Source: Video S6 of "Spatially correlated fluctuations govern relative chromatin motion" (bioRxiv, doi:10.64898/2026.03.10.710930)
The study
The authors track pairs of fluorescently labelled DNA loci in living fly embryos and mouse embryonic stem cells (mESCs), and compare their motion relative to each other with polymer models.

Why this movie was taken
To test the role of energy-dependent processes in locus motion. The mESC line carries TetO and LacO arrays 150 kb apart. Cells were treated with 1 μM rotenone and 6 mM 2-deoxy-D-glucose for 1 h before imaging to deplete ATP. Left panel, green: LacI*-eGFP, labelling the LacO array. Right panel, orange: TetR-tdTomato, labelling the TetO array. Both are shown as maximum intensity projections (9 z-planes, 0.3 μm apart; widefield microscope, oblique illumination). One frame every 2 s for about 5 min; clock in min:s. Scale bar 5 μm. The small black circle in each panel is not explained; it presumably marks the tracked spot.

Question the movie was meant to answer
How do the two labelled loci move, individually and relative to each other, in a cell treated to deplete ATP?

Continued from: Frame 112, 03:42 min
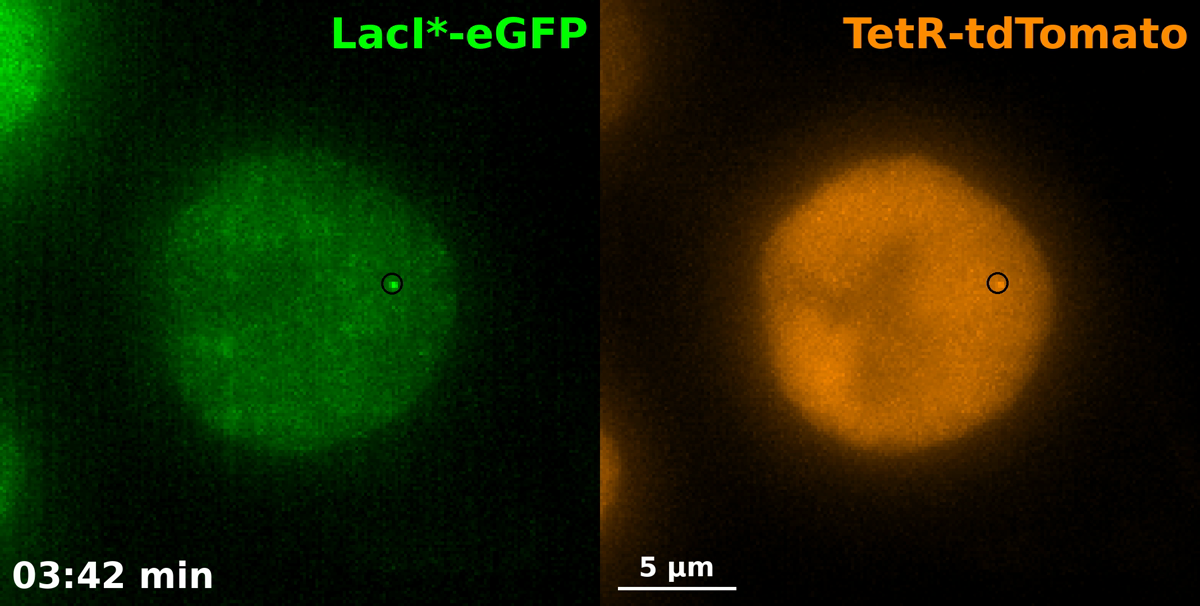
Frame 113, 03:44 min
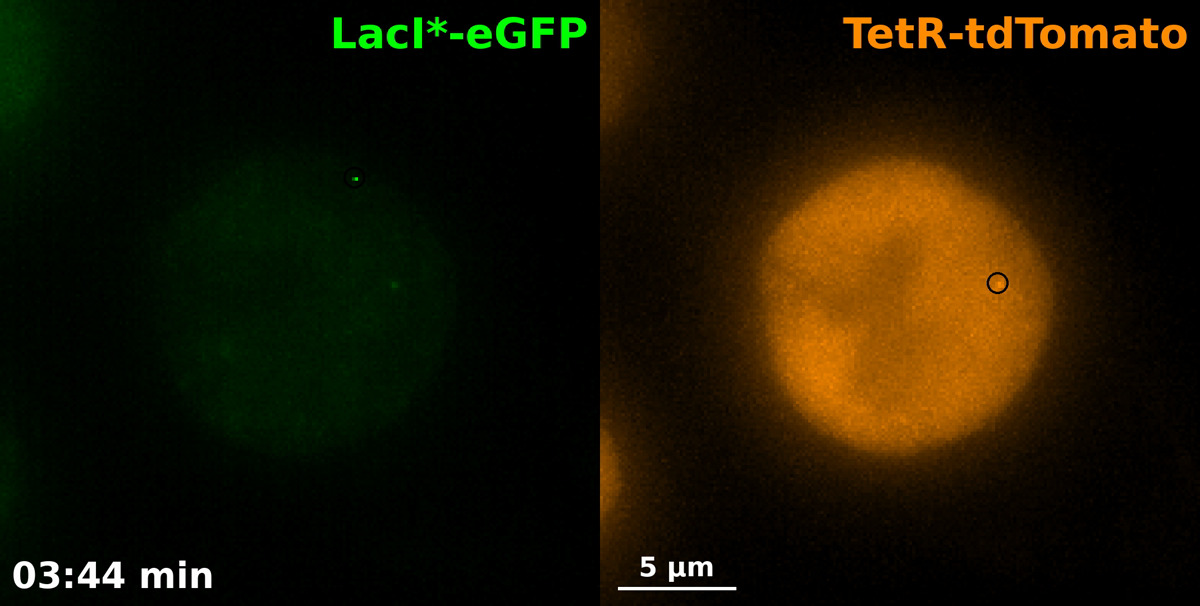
Both loci stay put in their chromatin neighbourhood over these 2 s, and the circled LacI*-eGFP spot near another part of the nuclear edge is almost certainly not the LacO array. The real LacO spot is still visible, now uncircled, within about 0.05 µm of its previous position. TetO has not measurably moved either, so their separation remains near 0.25 µm and the 150 kb linker shows no sudden stretch.

A true relocation would need a jump of about 4.7 µm in 2 s, tearing LacO away from its fibre neighbour and leaving a second spot behind. The newcomer is only about two pixels wide, sharper than the locus itself, which suggests a cosmic-ray or detector event that captured the tracking. Nucleoplasmic LacI*-eGFP and the neighbouring cells dim together, probably because the display rescaled to that peak, so repressor loss is unlikely. Counted as motion, this jump would falsely suggest very high mobility after ATP depletion.

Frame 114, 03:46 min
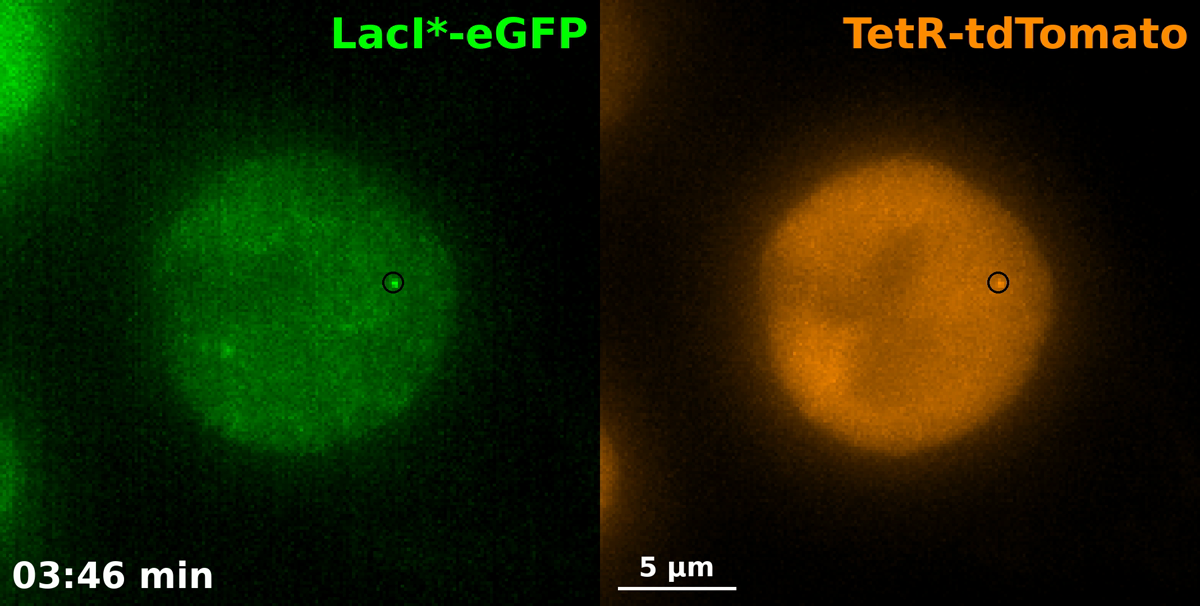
Both loci remain in the same chromatin neighbourhood, and the LacO array never left it. The bright speck near the nuclear edge is gone after 2 s, and the tracked LacI*-eGFP spot is again the one beside TetO, within about 0.05 µm of where it sat uncircled. This supports the earlier reading of a cosmic-ray or detector event: an array held by its DNA could not cross 4.7 µm and return, and a real repressor cluster would probably not vanish so completely.

TetO moves by no more than about 0.05 µm, and the projected gap stays near 0.2-0.25 µm, so the 150 kb linker shows no stretch or compaction.

Nucleoplasmic LacI*-eGFP and the neighbouring cells regain their brightness together, confirming that the dimming came from display scaling and not repressor loss. The LacI*-eGFP patch across the nucleus is distinct again and has not clearly moved, so no rotation is detectable here. The effect of ATP loss stays open.

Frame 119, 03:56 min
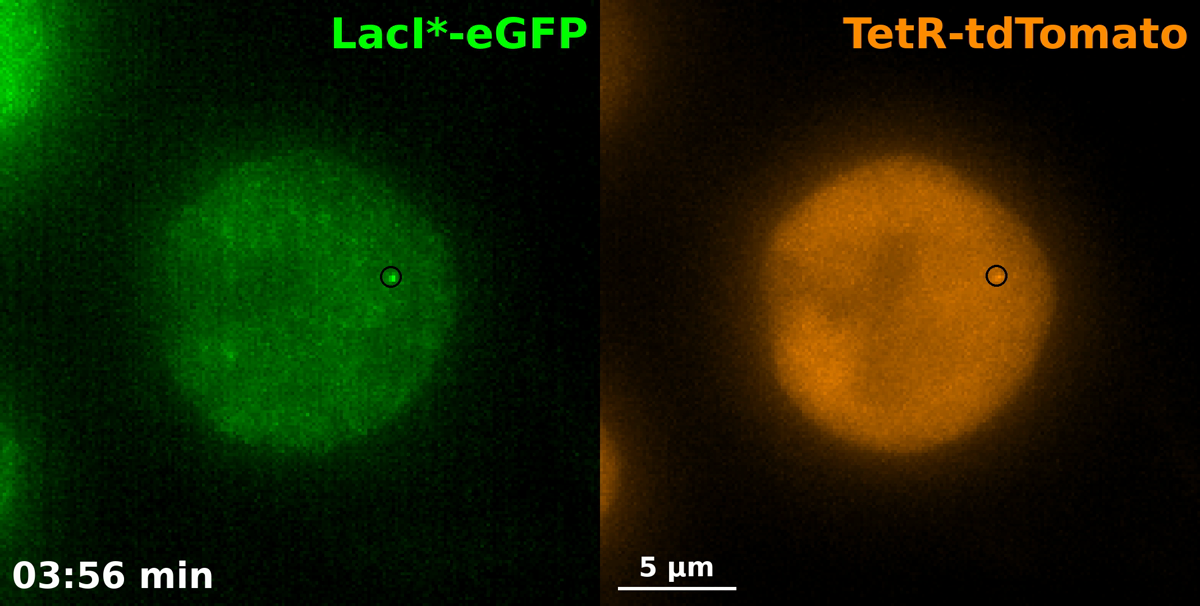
The nucleus appears to turn again after its pause, carrying both loci with it. LacO and TetO each move about 0.25-0.3 µm along the nearby nuclear edge, creeping over the first 8 s and stopping in the last 2 s. Over the same seconds the pattern of repressor-rich and repressor-poor regions turns by only about 1-2° the same way, while the nuclear outline hardly shifts. The LacI*-eGFP patch across the nucleus fades and does not move clearly beyond the uncertainty of its position. At the loci's distance from the centre such a turn supplies about 0.1 µm, so movement of the chromatin around them, or a tilt of the nucleus that projection hides, probably adds to it.

The loci keep a projected gap of about 0.2-0.25 µm, so the 150 kb linker mostly rides along without measurable stretch or compaction. Such stop-and-go motion could come from residual motor activity or elastic recoil of the cytoskeleton, which the movie cannot separate. A path shared this fully by both loci says little about the jitter of each on its own chain.

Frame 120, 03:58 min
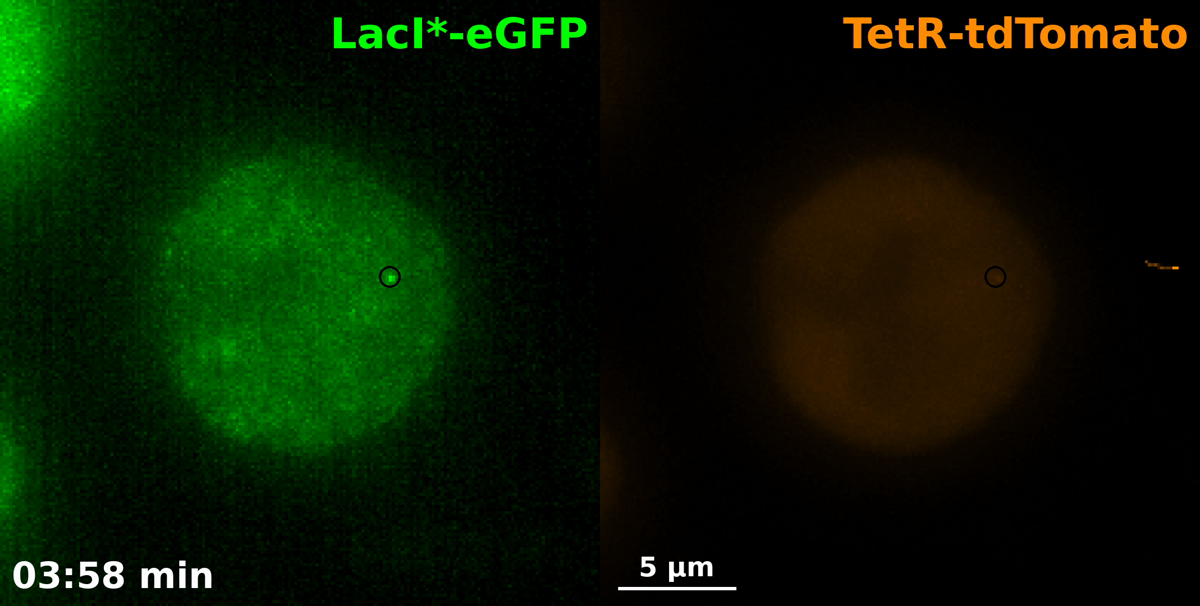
Both loci stay where the recent turn left them. LacO and TetO each move by no more than about 0.05 µm in 2 s, within the localisation error, and their projected gap remains near 0.2-0.25 µm. The 150 kb linker therefore shows no measurable stretch or compaction, and the brief stillness says nothing about ATP dependence.

The TetO array keeps its repressor, although TetR-tdTomato appears to collapse across the nucleus. The faint spot is still inside its circle, the TetR-poor regions keep their layout, and the neighbouring cells dim equally, while LacI*-eGFP does not fall. Real loss from every cell within 2 s is implausible. A thin streak about 1.4 µm long, lying nearly 4 µm outside the nucleus, has probably reset the display scale. Its track-like shape suggests a charged particle crossing the detector, which makes the same origin more plausible for the earlier LacI*-eGFP speck. This time the tracking stays on the locus.

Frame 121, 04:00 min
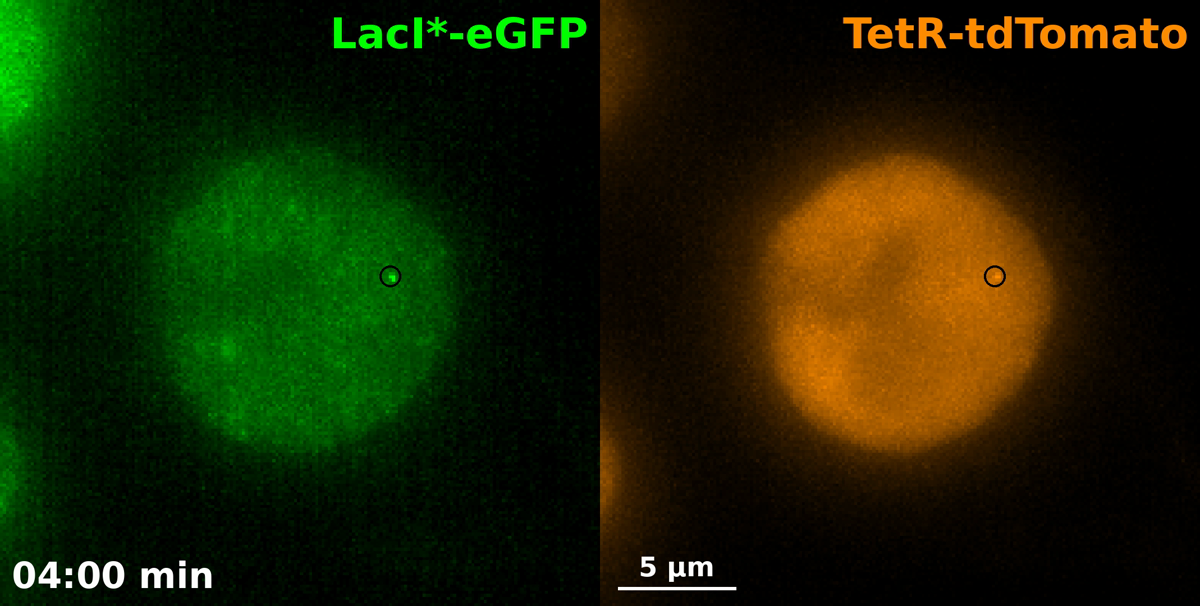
Both loci remain in the same chromatin neighbourhood, and the TetO array has kept its repressor. TetR-tdTomato is back across the nucleus and in the neighbouring cells within 2 s, just as the streak outside the nucleus disappears. This supports the earlier reading that the streak reset the display scale, because cells could not lose and restore their repressor together this fast. The TetO spot is again visible in its circle, and the TetR-poor regions return with the same layout, so the chromatin did not reorganise while it was hard to see.

LacO and TetO each shift by no more than about 0.05 µm, within the localisation error. Their projected gap stays near 0.2 µm, so the 150 kb linker shows no measurable stretch or compaction. The LacI*-eGFP patch across the nucleus sharpens without clearly moving, so the recent turn has not detectably resumed. Two quiet seconds do not reveal how ATP loss affects mobility.

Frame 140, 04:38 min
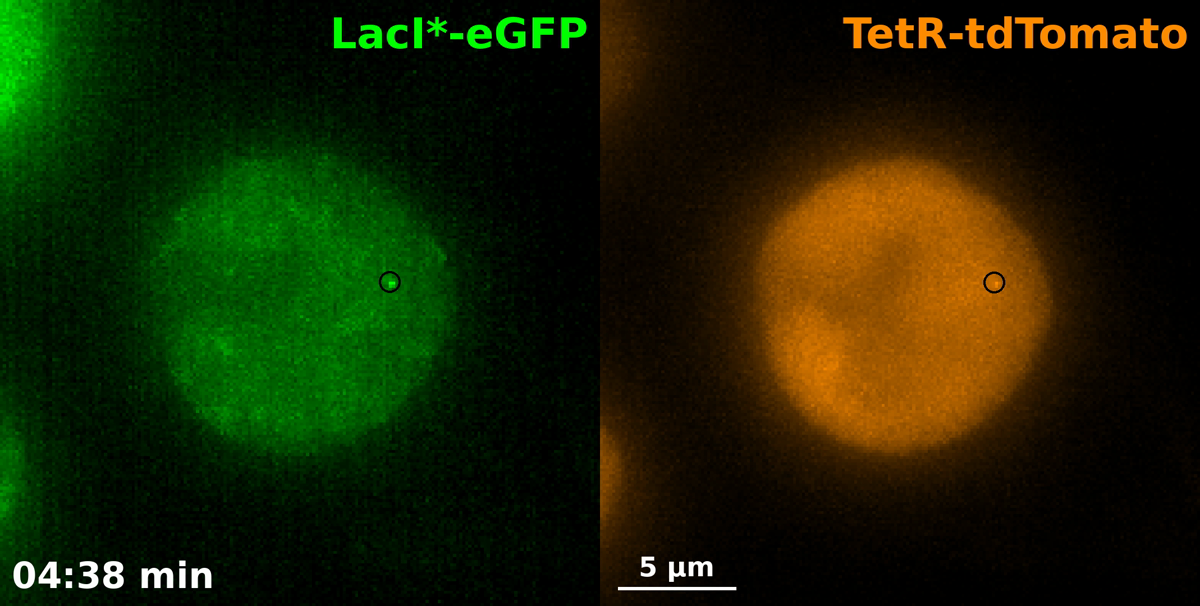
Both loci reverse course together, so most of their path is again probably motion of their shared surroundings. LacO and TetO first move about 0.15-0.2 µm along the nearby nuclear edge by 04:06, pause until about 04:16, then go back about 0.4 µm, mostly by 04:26. After that they hover, ending about 0.25-0.3 µm back from where they began. Their projected gap stays near 0.15-0.25 µm, so the 150 kb linker shows no clear stretch or compaction.

The return resembles the earlier rocking, and rotation is again supported. The pattern of repressor-rich and repressor-poor regions turns back by about 2.7° as the loci return. The whole nucleus also shifts by about 0.15-0.2 µm, partly in the loci's direction, and that shift hides the opposite motion expected of the LacI*-eGFP patch across the nucleus, which hardly moves in absolute terms. Turn and shift together account for most of the loci's return, although the nuclear edge nearest the patch moves out slightly more than the opposite edge moves in, so a small change in shape or focus may contribute. Residual motors or elastic recoil could drive such motion, so its dependence on ATP stays open.

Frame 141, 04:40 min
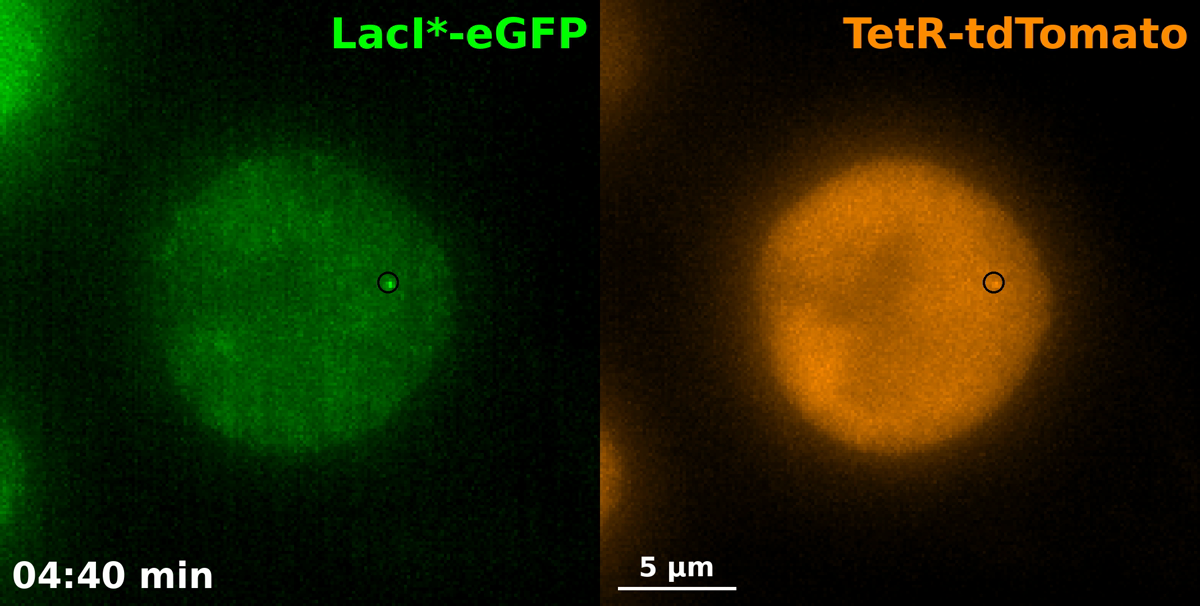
Both loci stay in the same chromatin neighbourhood, and these 2 s show only a small difference in their steps. LacO shifts by roughly 0.1 µm toward the nuclear interior while TetO moves by no more than about 0.05 µm, so their projected gap opens slightly, from about 0.2 to 0.25 µm. That is within its earlier range and close to the localisation error. If real, it is the kind of independent jitter that thermal bending of the 150 kb linker would give, and it needs no motor.

The LacI*-eGFP patch across the nucleus does not measurably move and the nuclear outline holds, so neither rotation nor the recent shape change detectably continues. Nucleoplasmic LacI*-eGFP dims while the LacO spot stays distinct. A change in focus or display scaling explains this better than repressor gathering on the array within 2 s. The effect of ATP loss stays open.

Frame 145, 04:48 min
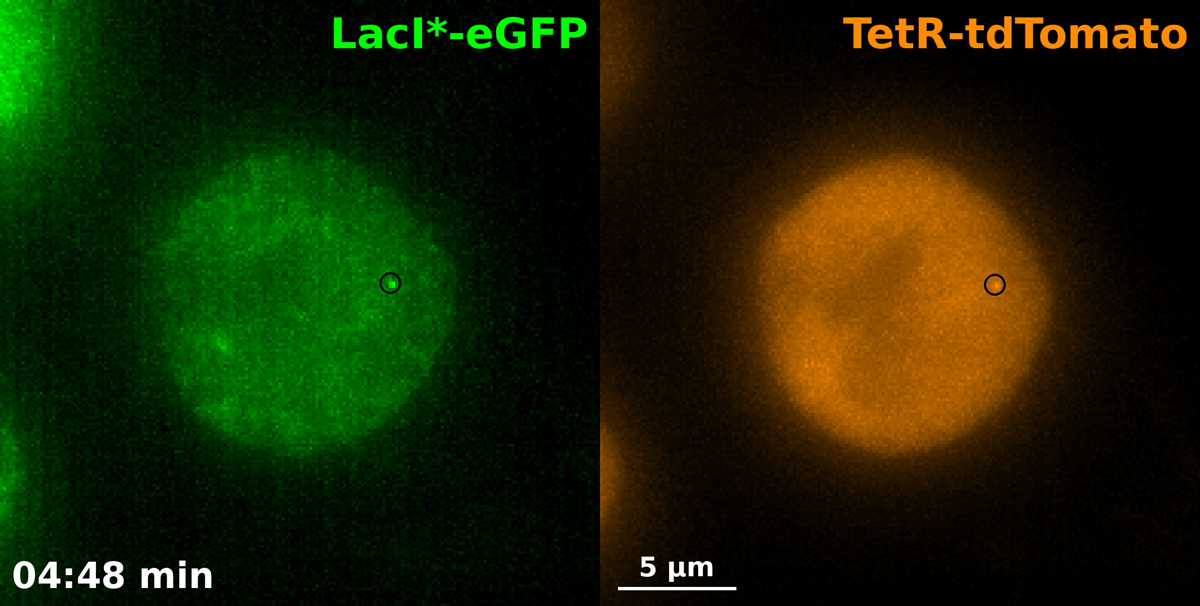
Both loci remain tethered in the same chromatin neighbourhood and only jitter over these 8 s. LacO steps about 0.1 µm back toward the nuclear edge in the first 2 s, undoing its preceding inward step, and then hovers. TetO creeps by about 0.1 µm in a broadly similar direction, mainly along the nearby edge. Their projected gap ends at 0.2-0.25 µm, so the 150 kb linker shows no lasting stretch. LacO's quick reversal fits either elastic recoil of a tethered chain under thermal kicks or localisation error, and neither requires ATP.

The LacI*-eGFP patch across the nucleus becomes sharper without clearly shifting, and the nuclear outline holds, so rotation is not detectable here. The central TetR-poor regions gain contrast in the same layout while the TetR-rich area beside them fades. Altered focus or nuclear height again explains this better than chromatin condensation within seconds.

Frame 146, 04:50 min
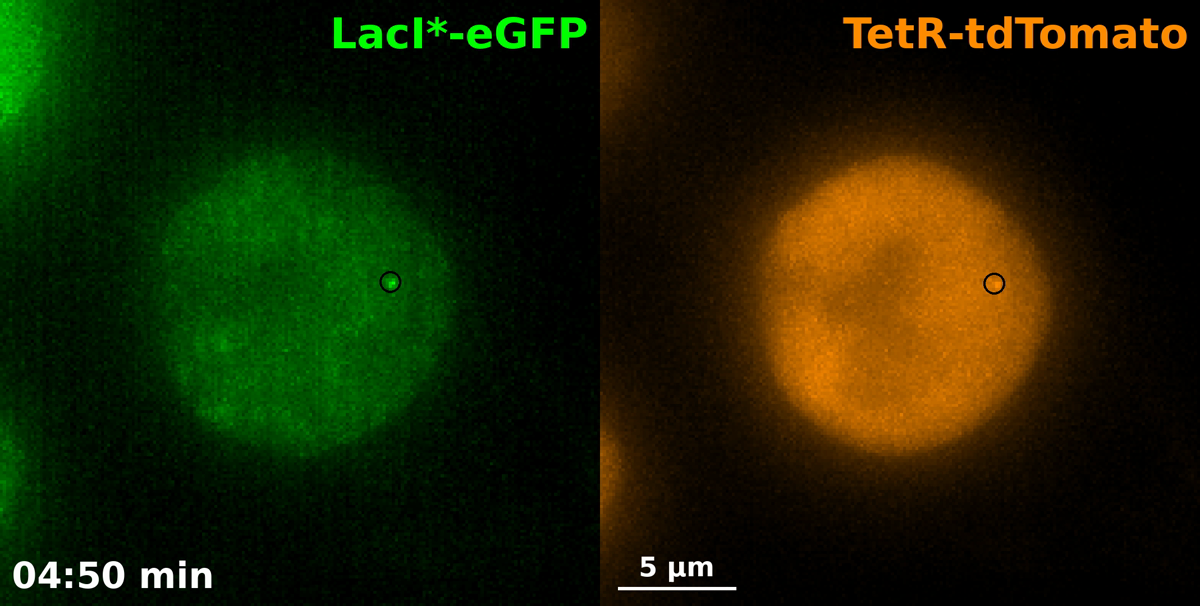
Both loci hold their place in the chromatin, with LacO and TetO each shifting by no more than about 0.05 µm in 2 s, within the localisation error. Their projected gap stays near 0.2 µm, so the 150 kb linker shows no measurable stretch or compaction. A tethered chain under thermal kicks can easily stay this still for 2 s, so the pause says nothing about ATP dependence.

The LacI*-eGFP patch across the nucleus loses its compact bright core and becomes diffuse without clearly shifting, so no turn is detectable. The LacO spot stays compact as the patch fades, which fits specific binding to the array and a less stable or out-of-focus accumulation in the patch. The TetR-poor regions sharpen again, and one near the nuclear edge on the patch's side stands out more. Small changes in focus or nuclear height probably explain this better than chromatin rearrangement within 2 s.

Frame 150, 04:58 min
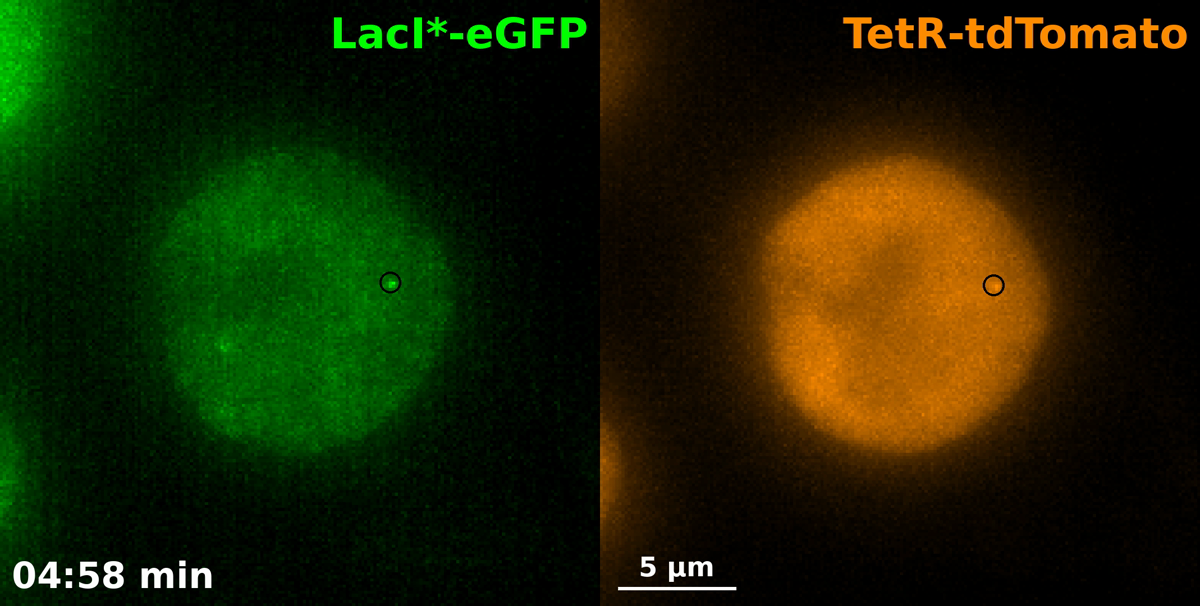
Both loci end the recording held in the same chromatin neighbourhood. LacO and TetO each make only tiny back-and-forth steps over these 8 s, with net shifts of less than 0.1 µm, near the localisation error. Their projected gap opens to about 0.3 µm around 04:54 and is back near 0.22 µm at the end, so the 150 kb linker shows no lasting stretch, and thermal jitter of a tethered chain is enough to explain the steps.

The LacI*-eGFP patch across the nucleus regains a compact core without shifting, so no turn is detectable. Its return to the same place favours a persistent accumulation going in and out of focus over the less stable one I suggested at 04:50. Nucleoplasmic LacI*-eGFP brightens briefly, then fades, together with the neighbouring cells, which shows display scaling or illumination, not repressor release.

Over the whole movie, the treated loci kept moving, but their larger excursions were mostly shared and their gap changed little. Whether ATP loss slowed either motion still needs the untreated comparison.

